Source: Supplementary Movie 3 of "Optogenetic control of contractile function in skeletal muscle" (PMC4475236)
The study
The authors use transgenic mice expressing the light-gated cation channel ChR2(H134R), fused to EYFP, under the chicken-β-actin promoter. They test what direct illumination does to skeletal muscle, including individual small muscles of the larynx.

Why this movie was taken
It tests selective stimulation of one intralaryngeal muscle. A larynx explanted from a ChR2-transgenic mouse, without working nerve input, is kept in gassed Tyrode solution and filmed through a macroscope under white light from above. A 400 µm light guide coupled to a 470 nm LED is placed in front of the superior cricoarytenoid muscle. A 542±27 nm filter blocks the stimulation light, so blue flashes should not be expected in the image. The picture is a single greyscale view in which brightness is reflected light, not a fluorescent marker; the area between the vocal cords is generally darker than the tissue around it. Videos were recorded at 15 or 30 frames per second; which applies here, the pulse pattern and the light onset are not stated. No clock or scale bar.

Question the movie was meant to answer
Does the open area between the vocal cords change during illumination of this muscle, and if so, in which direction and when?

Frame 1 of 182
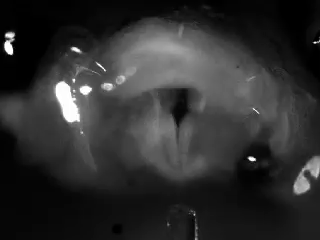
This mouse larynx is a valve of paired vocal folds carried on mobile arytenoid cartilages. In the animal, nerve-driven muscles rotate and slide these cartilages: the posterior cricoarytenoid is the main abductor, opening the airway for breathing, while adductors close it for protection and voice. Here working nerve input is absent, so the experiment asks whether ChR2 can replace it. Blue light should open this cation channel in the muscle membrane, depolarise the fibres and trigger action potentials, calcium release and contraction. Confining light to the superior cricoarytenoid tests whether one small muscle can reshape the glottis, and which way it moves it.

The folds now lie close together in a largely narrow configuration. They nearly meet along a midline slit, and the dark airway widens only toward the opposite end, beneath the bright arch of tissue. The paired bodies flanking the slit are probably arytenoid tissue, though dorsal and ventral cannot be assigned securely from this view. A blunt, transparent rod beyond the slit end is probably the light guide.

This posture probably reflects passive elastic recoil and resting muscle tension. But a single frame cannot exclude ongoing contraction, since the stimulation light is filtered out, so it serves only as a provisional baseline.

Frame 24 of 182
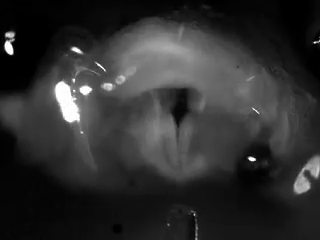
The larynx holds its posture: the folds still nearly meet along the midline slit, and the wider airway beneath the arch keeps the same outline, with no lasting shift of the presumed arytenoid tissue on either side. Over these 23 frames, about 0.8 or 1.5 s depending on the recording rate, no muscle has produced a sustained change in the glottis. The flickering glints beside the folds come from the wet surface and are not matched by tissue displacement, so they are not evidence of contraction.

This strengthens the baseline. Laryngeal muscles are known to be fast, so effective tetanic stimulation should move the cartilages well within this time. Most likely the light is still off and passive recoil balances resting tension, although a steady contraction already present at the start, or a very brief or weak twitch, cannot be excluded.

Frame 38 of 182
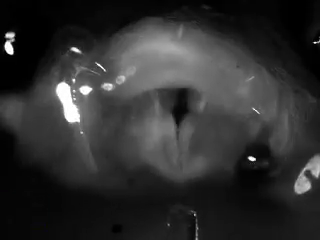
The larynx remains at rest: the folds keep the same near-closed slit, the wider airway beneath the arch keeps its outline, and the presumed arytenoid tissue shows no lasting shift on either side. This adds about 0.5 or 0.9 s of quiet, depending on the recording rate, and the bright patch that varies beside the larynx is surface glare with no tissue movement.

The stillness suggests that muscle fibres without working nerve input are not generating visible rhythmic or spontaneous contractions, as expected for skeletal muscle, which normally waits for a motor command. The observation light also drives no new movement, although a constant low tone from ChR2 would look the same. The superior cricoarytenoid is therefore probably still unstimulated. If the glottis later changes abruptly and then returns to this posture, this steady baseline would make drift an unlikely cause.

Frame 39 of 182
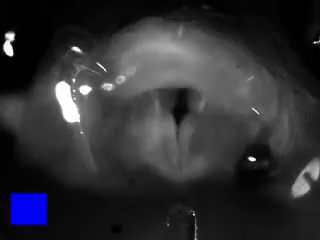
The superior cricoarytenoid has probably just entered its stimulation period, but the larynx has not yet answered. An overlaid square, which most likely signals LED on, appears for the first time, while the fold edges, the midline slit and the wider airway beneath the arch keep their outlines. If the marker does mean light on, the earlier frames were a true unstimulated baseline, which makes light-driven contraction before now unlikely.

Only one frame, about 33 or 67 ms, separates the two views, and the light may have begun late within it. ChR2 is known to open within milliseconds, but the fibres must still depolarise to threshold, release calcium, form cross-bridges and take up slack before the arytenoid cartilage moves. The stillness therefore fits this excitation–contraction delay, or a marker slightly ahead of the light, and is not evidence that stimulation failed. The direction of any glottal response remains unknown.

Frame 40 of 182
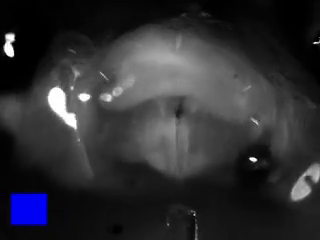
The larynx is now closing its airway, within one frame (about 33 or 67 ms) of the stimulation marker appearing. The fold edges straighten and come together into a thin midline seam, the presumed arytenoid bodies press together, and the dark opening beneath the arch shrinks to a small remnant. The arch itself moves toward the folds and covers part of the gap, while the light guide stays put, so this is tissue movement and not camera shift.

The speed and timing fit ChR2 depolarising the fibres and driving a fast contraction without nerve input, which supports reading the square as light on. The muscle probably pulls the arytenoids together, acting as an adductor. Because the arch and the flanking tissue also shift, its force may be transmitted through the linked cartilages, or scattered light may recruit neighbouring muscles. Part of the lost opening could therefore be tilt or overhang of the arch, so visible area may overstate true fold adduction.

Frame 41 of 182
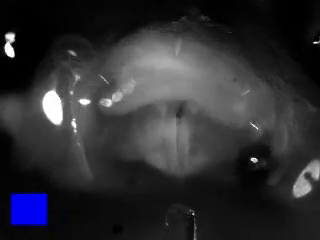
The larynx reaches its tightest closure as the contraction's mechanical effect keeps spreading. The arytenoid bodies made most of their movement in the previous interval, but their airway ends still draw in: the gap between them narrows from about a third to about a sixth of its resting width. The arch advances again by about half its first step, carrying its surface highlights with it, and almost no dark airway remains visible, while the light guide stays nearly still.

Both movements therefore slow, the arytenoids more than the arch. The arytenoids are probably nearing their limit along the seam, where extra muscle force raises contact pressure more than it moves tissue. The arch has no such stop yet and may be tilting as tension passes through the linked cartilages and soft tissue, or as scattered light recruits neighbouring fibres; the view cannot separate these. The last loss of open area is part adduction and part overhang by the arch. Without the pulse pattern, a held contraction and a twitch near its peak still look alike.

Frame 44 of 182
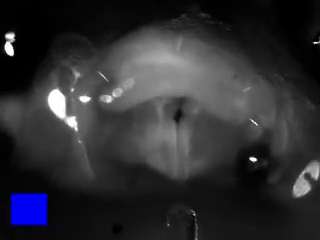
The larynx begins to relax from peak closure while the marker still shows stimulation. The arch holds its most advanced position for about one frame, then draws back from the folds over the next two (about 67 or 133 ms). The airway ends of the arytenoids also part a little, so the gap between them returns to about a third of its resting width. The bodies still press together along most of the midline seam, so the glottis is only partly reopening.

This argues against a perfectly steady contraction. The muscle's force is probably falling between pulses, or the marker spans a train or outlasts the light. Under continuous light, the ChR2(H134R) current is known to sag from its peak to a smaller plateau, with a half-time near 46 ms in heart cells [PMC8448166], and sustained depolarisation can inactivate sodium channels, so action potentials may fail; the movie cannot separate these. Elastic recoil of the stretched tissue probably pulls the arch back first, and the arytenoids follow where they are least tightly pressed. Whether closure now renews or keeps decaying will help tell pulsed activation from fading drive.

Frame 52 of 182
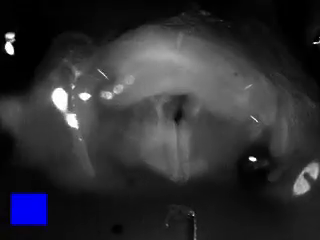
The superior cricoarytenoid is probably holding a partial, sustained contraction that keeps the glottis narrow while the rest of the larynx slowly recoils. Over these eight frames (about 0.27 or 0.53 s), with the marker still on, the arytenoid bodies stay together along the seam, but their airway ends part further, until the gap between them is about half its resting width. Most of this comes in the first three frames. The arch creeps back as well and uncovers slightly more of the dark airway.

Closure has now lasted about 0.4 or 0.8 s, much longer than a single twitch would be expected to last in fast laryngeal muscle, so continuing activation is likely. No renewed closing stroke is visible, which argues against slow, separate twitches, although rapid pulses could fuse mechanically or be missed at this frame rate. The early overshoot followed by slow decline fits ChR2 current settling to its plateau or some fibres losing excitability, but viscoelastic yielding of the cartilages and soft tissue under steady force could look the same.

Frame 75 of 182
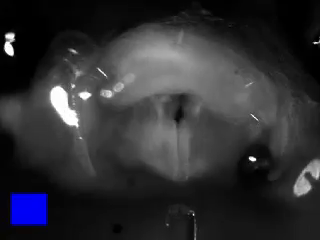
The superior cricoarytenoid is probably holding a stable contraction that keeps the airway narrow. Over these 23 frames (about 0.8 or 1.5 s), with the marker still on, the arytenoid bodies stay together along the seam and the gap at its end stays near half its resting width. The arch withdraws barely further and the airway looks somewhat darker and clearer, so the early recoil has largely settled into a plateau.

This weakens the idea that activation was simply fading towards failure, and no fatigue large enough to release the glottis is visible. The fold tissue now brightens and dims by about 1% in a regular three-frame cycle that was absent at rest. It could be pulsed stimulation sampled by the camera, as leaked light or EYFP emission, or a fine tremor of the muscle; video compression may also shape it. A fused train of action potentials driven by light pulses would explain the hold. Under continuous light, the known ChR2 plateau current could instead sustain partial depolarisation and calcium release. Passive sticking of the wet folds could also help keep the seam shut, so reopening after light-off will be the key test.

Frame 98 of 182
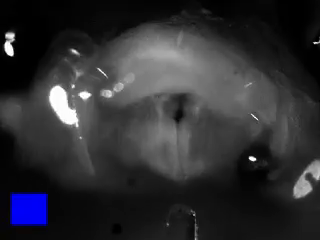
The superior cricoarytenoid is probably still holding its contraction, and the glottis has reached a steady mechanical state. Over these 23 frames (about 0.8 or 1.5 s), with the marker still on, the arytenoid bodies stay together along the seam. The small dark opening at its end shows no clear gain in size, and the arch edge keeps its place, so the slow recoil seen earlier has essentially stopped.

Closure has now lasted about 1.9 or 3.9 s. If activation were failing steadily, tissue that recoiled so quickly after the early peak should keep opening; instead it probably rests where remaining muscle force balances elastic recoil. Modest fatigue could still go unseen, because arytenoids pressed together can lose some contact force without separating. The faint three-frame brightness cycle continues in the fold tissue, without a matching opening and closing of the airway. It hints at pulsed light whose twitches have fused mechanically, but the frame rate is too low to read the pulse rate, and a steady ChR2-driven depolarisation is not excluded. Passive adhesion of the wet folds also remains possible until the light goes off.

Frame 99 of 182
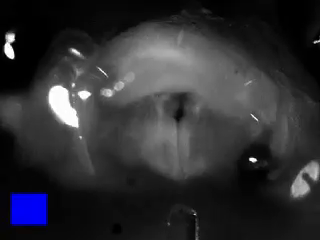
The larynx did not visibly change over this single frame (about 33 or 67 ms): with the marker still on, the arytenoid bodies stay together along the seam, and the arch edge and the small dark opening beneath it keep their places. The superior cricoarytenoid is therefore probably still holding its contraction at the plateau. The only clear differences are in reflections beside the larynx and at distant points around it, without matching tissue displacement, so they probably come from a moving fluid surface and not from muscle.

The closing stroke took no longer than an interval like this one, so a comparable new stroke or a rapid release should have been visible, and neither occurred. Force ripple too small to move the cartilages cannot be excluded. The stillness adds no evidence on whether fused pulses, steady ChR2-driven depolarisation or adhesion of the wet folds maintains the closure.

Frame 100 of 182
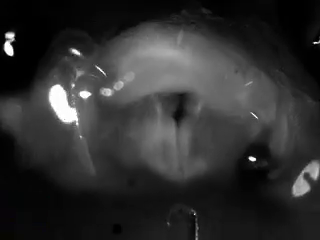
The superior cricoarytenoid has probably just lost its light drive, and the larynx is already letting go. The stimulation marker is gone after about 61 frames (2 or 4 s). In this one frame the airway ends of the arytenoid bodies move apart, widening the gap between them from about half to about 70% of its resting width, and the dark opening grows by half or more. The arch edge has hardly moved, so this gain is real abduction of the arytenoid margins and not uncovering by the arch.

The first loss of force therefore shows at the arytenoids. ChR2(H134R) is known to close over tens of milliseconds after light-off (half-time about 14 ms in heart cells [PMC8448166]), and the fibres must then repolarise, pump calcium back into the sarcoplasmic reticulum and detach cross-bridges before elastic recoil can separate the cartilages. Release within one frame fits these steps only if each is quick, or if the light ended slightly before the marker did. It suggests that active force held the closure at the airway end; the deeper seam is still shut, so adhesion of the wet folds there is untested.

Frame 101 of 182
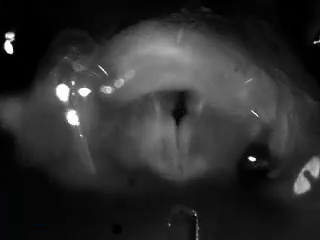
The larynx continues to relax quickly, within one to two frames (at most about 67 or 133 ms) of the marker disappearing. The arch now draws back from the folds, carrying its highlights with it, and the airway ends of the arytenoids move further apart, so the gap between them is already about 90% of its resting width. The light guide stays nearly still, so the tissue itself is recoiling.

The timing fits ChR2 closing, the fibres repolarising and calcium being pumped away, so cross-bridge force falls and stretched tissue springs back. This links the held position of both arch and arytenoids to active force, since both had barely moved on the plateau. A dark wedge begins to enter the seam, although its deeper part still looks shut. Some of the gained opening is uncovering by the arch, but the sideways parting is true abduction. Release is slower than the one-frame closing stroke, probably because force decays gradually, and the arch follows the arytenoids by about a frame.

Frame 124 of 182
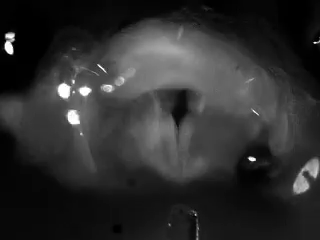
The larynx has passively reopened toward its resting shape now that the light drive is probably gone. Over 23 frames (about 0.8 or 1.5 s), with the marker still absent, the arch draws slightly further back. The arytenoid bodies, already apart at their airway end, part a little further along the seam, so the dark opening tapers into it as a deeper wedge. The open area rises from about 80% to over 90% of its resting value. Most of this gain comes early and the rest is slow, though image sharpness also varies, making the last small step uncertain.

The fast part probably reflects cross-bridges detaching as calcium is pumped away; the slow tail fits viscoelastic recoil of cartilage joints and mucosa. Elastic recoil is enough to explain the opening, with no need for an active abductor. The parting margins argue against wet adhesion as the main force holding that region shut. The rest of the seam stays closed, but it was nearly closed at rest too, so it does not indicate remaining contraction.

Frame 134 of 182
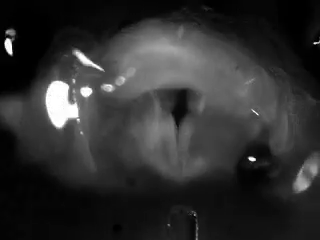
The larynx has settled into its relaxed posture: over these ten frames (about 0.33 or 0.67 s), with the stimulation marker still absent, the wedge-shaped airway opening, the arch edge and the arytenoid margins all keep their places. The slow recoil has therefore ended or become too small to see, and the passive pull of cartilage joints and mucosa probably balances whatever resting tension remains. The large change in glare beside the larynx comes without movement of the tissue around it, so it probably reflects the fluid surface and not a contracting muscle.

The fibres show no visible after-contraction or rebound. This fits muscle membranes that have repolarised and returned to quiet once the ChR2 current stopped, with no motor nerve to re-excite them. Stillness alone cannot show that the fibres remain excitable; a second closing stroke with renewed light would test that.

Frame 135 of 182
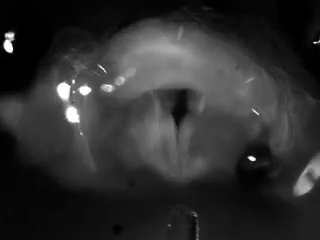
The larynx stays in its relaxed posture over this single frame (about 33 or 67 ms): the wedge-shaped airway opening, the arch edge and the arytenoid margins all keep their places, and no stimulation marker is present. The glare beside the larynx shrinks and splits sharply, but the neighbouring tissue does not move with it, so the fluid film over the surface probably shifted and no muscle contracted.

The earlier closing stroke took no longer than one such interval, so a comparable contraction would probably have shown here. Its absence fits fibres that remain electrically quiet without ChR2 current or working nerve input, and it shows that a disturbed bath surface can alter the image without altering the glottis. A twitch too weak to move the cartilages would go unseen, and whether the muscle can respond again is still untested.

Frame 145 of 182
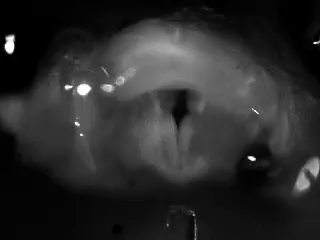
The larynx stays relaxed and open over these ten frames (about 0.33 or 0.67 s), with no stimulation marker. The arch edge keeps its place, and the wedge-shaped airway opening keeps essentially the same outline. In the last frame its tip looks slightly sharper and longer along the seam. The light guide's outline and the surface glare change in that frame too, so a moving fluid surface probably refracts the view, and this is not evidence of abduction.

About 45 frames (1.5 or 3 s) have now passed since the marker disappeared, with no renewed closure. Without ChR2 current or working nerve input, the superior cricoarytenoid's fibres probably remain at rest with low cytosolic calcium, and passive recoil alone holds the airway open. This further weakens the idea of delayed after-contractions, although the muscle's ability to respond again remains untested.

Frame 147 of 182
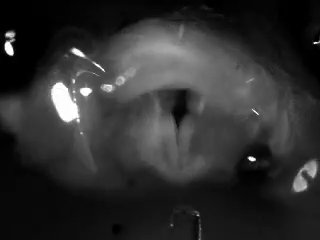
The larynx stays relaxed over these two frames (about 67 or 133 ms): the arch edge, the wedge-shaped airway opening and the arytenoid margins keep their places, and no stimulation marker is present. The glare beside the larynx swells and merges, and the light guide's outline shifts slightly sideways, but neither is matched by movement of the folds. A moving fluid surface probably explains both, although a small real movement of the guide cannot be excluded.

The interval is long enough to have caught a closing stroke as fast as the earlier one, so the superior cricoarytenoid is probably still electrically quiet without ChR2 current or working nerve input. The stillness also suggests that a disturbance of the bath, or a slight nudge of the guide, does not by itself make the glottis close, which keeps the link between the earlier closure and the marker strong. Whether the muscle can respond again remains untested.

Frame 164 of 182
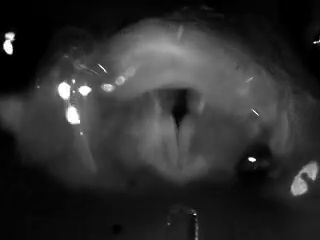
The larynx stays relaxed and open: over these 17 frames (about 0.6 or 1.1 s), with no stimulation marker, the arytenoid margins, the wedge-shaped airway opening and the arch edge keep their places. The glare beside the larynx narrows and finally splits in two, as it did earlier, again without movement of the folds, so the shifting fluid surface remains the likely cause.

The marker has now been absent for about 64 frames (2.1 or 4.3 s), slightly longer than the roughly 61 frames it was shown. Over that time the superior cricoarytenoid has shown no delayed closure, and the opening no longer drifts wider. This fits fibres whose calcium has been cleared and whose cross-bridges have largely detached, leaving the glottis at its passive elastic balance. It also argues against a lasting contracture after stimulation, although a small residual tension cannot be excluded, and whether the muscle can respond again remains untested.

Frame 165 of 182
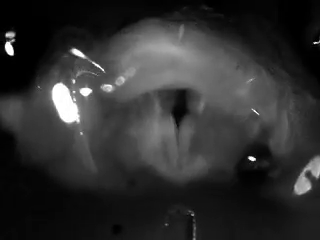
The larynx stays relaxed and open over this single frame (about 33 or 67 ms): the wedge-shaped airway opening, the arytenoid margins and the arch edge keep their places, and no stimulation marker is present. The superior cricoarytenoid therefore shows no sign of renewed activation, as expected for fibres with neither ChR2 current nor working nerve input.

The glare beside the larynx abruptly merges and a bright streak appears near it, but the tissue landmarks around them do not shift. Reflections far from the larynx and the outline of the light guide change in the same interval, which points to a ripple in the bath surface rather than a local twitch. A contraction too weak to move the cartilages would still go unseen, so this frame adds only a little to the evidence for rest and none on whether the muscle can respond again.

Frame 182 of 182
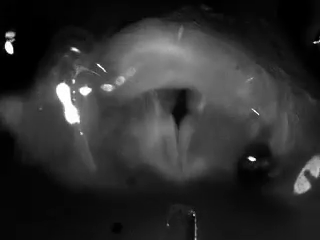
The larynx ends at rest, with its airway held open by passive elastic balance. Over these last 17 frames (about 0.6 or 1.1 s), with no stimulation marker, the arytenoid margins, wedge-shaped opening and arch edge keep their places. Only the reflections beside the larynx vary, narrowing, broadening once and narrowing again, while the folds stay still, so bath movement remains the likely cause.

The marker has now been absent for about 82 frames (2.7 or 5.5 s), longer than it was shown. No delayed contraction is visible, as expected for fibres without ChR2 current or working nerve input.

The movie therefore answers its question for one stimulation: the open area shrinks within a frame of the marker appearing, stays reduced, and recovers after it disappears. This supports light-driven adduction, probably by the superior cricoarytenoid. Arch overhang inflates the apparent closure, and recruitment of neighbouring muscle by scattered light is not excluded. With no second stimulus, repeatability remains untested here.

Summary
The larynx is a valve: muscles move the arytenoid cartilages and folds, and elastic tissue returns them when force falls. In this explant, light-gated ChR2 replaces the missing nerve command by depolarising muscle fibres directly. Times are given for 30 or 15 frames per second.

The larynx rested with a narrow, wedge-shaped airway until the light-on marker appeared at frame 39 (about 1.3 or 2.5 s). By frame 40 the arytenoid bodies had pressed together and the arch of tissue had moved toward them, leaving about 6% of the visible opening. Closure was tightest at frames 41–42, and by frame 44 both arch and arytenoids were recoiling. From about frame 52 to 99 the larynx held a weaker, nearly steady closure, with the gap between the arytenoids near half its resting width, probably through sustained muscle activation. The marker was gone at frame 100 (3.3 or 6.6 s), and reopening was already clear in that frame. The opening recovered to over 90% of its resting area by frame 124, probably through elastic recoil. The larynx then stayed almost still to the end (6 or 12 s).

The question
Yes: the visible open area decreases during illumination. The baseline (frames 1–38) is steady, closure appears at frame 40, and the smallest opening comes at about frames 41–42. A partial reduction persists through frame 99, and recovery begins at frame 100. By frame 182 about 95% of the resting area is back. In another recording from this study, where the light guide can be seen to light up, it does so in exactly the frames that carry the same marker, so the marker very probably means light on. In a companion larynx, light opened the airway instead, so closure is not a general effect of light on the larynx.

The movie answers direction and timing clearly, to within about a frame, for one stimulus. It answers only partly whether the superior cricoarytenoid acts alone, because scattered light could recruit neighbouring muscle. The gap between the arytenoids narrows sideways, so true adduction occurs, but its exact share is not measured, because the arch overhangs the airway. Repeatability is untested.

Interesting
1. Closure overshoots, then settles (frames 41–52). The overshoot is clear, but its cause is not. ChR2 desensitisation, sodium-channel inactivation or viscoelastic yielding could each explain it. Fold tissue also brightens and dims by about 1% every three frames only during the marker, which hints at pulsed light, though tremor or video compression could contribute. Recording force and membrane potential under pulsed and continuous light, beside passive stretch tests, would separate them.

2. The arch moves with the arytenoids. It peaks with them during closure, but on release it follows them by about a frame. I am confident of the movement. It probably reflects force passing through linked cartilages, but other muscles may be recruited, so one small muscle might reshape more than the fold edges. Moving or narrowing the light spot, cutting candidate muscles and filming from the side would test this.

3. Closing takes about one frame, whereas reopening has a fast part and a slow tail: roughly 70% of the area regained after light-off is back within two frames, and the rest takes many more. I am fairly sure of the asymmetry. Active force probably closes the valve, while calcium clearance, cross-bridge detachment and then tissue viscoelasticity set reopening. High-speed imaging with a calcium reporter, compared with recoil after passive displacement, could assign each phase.

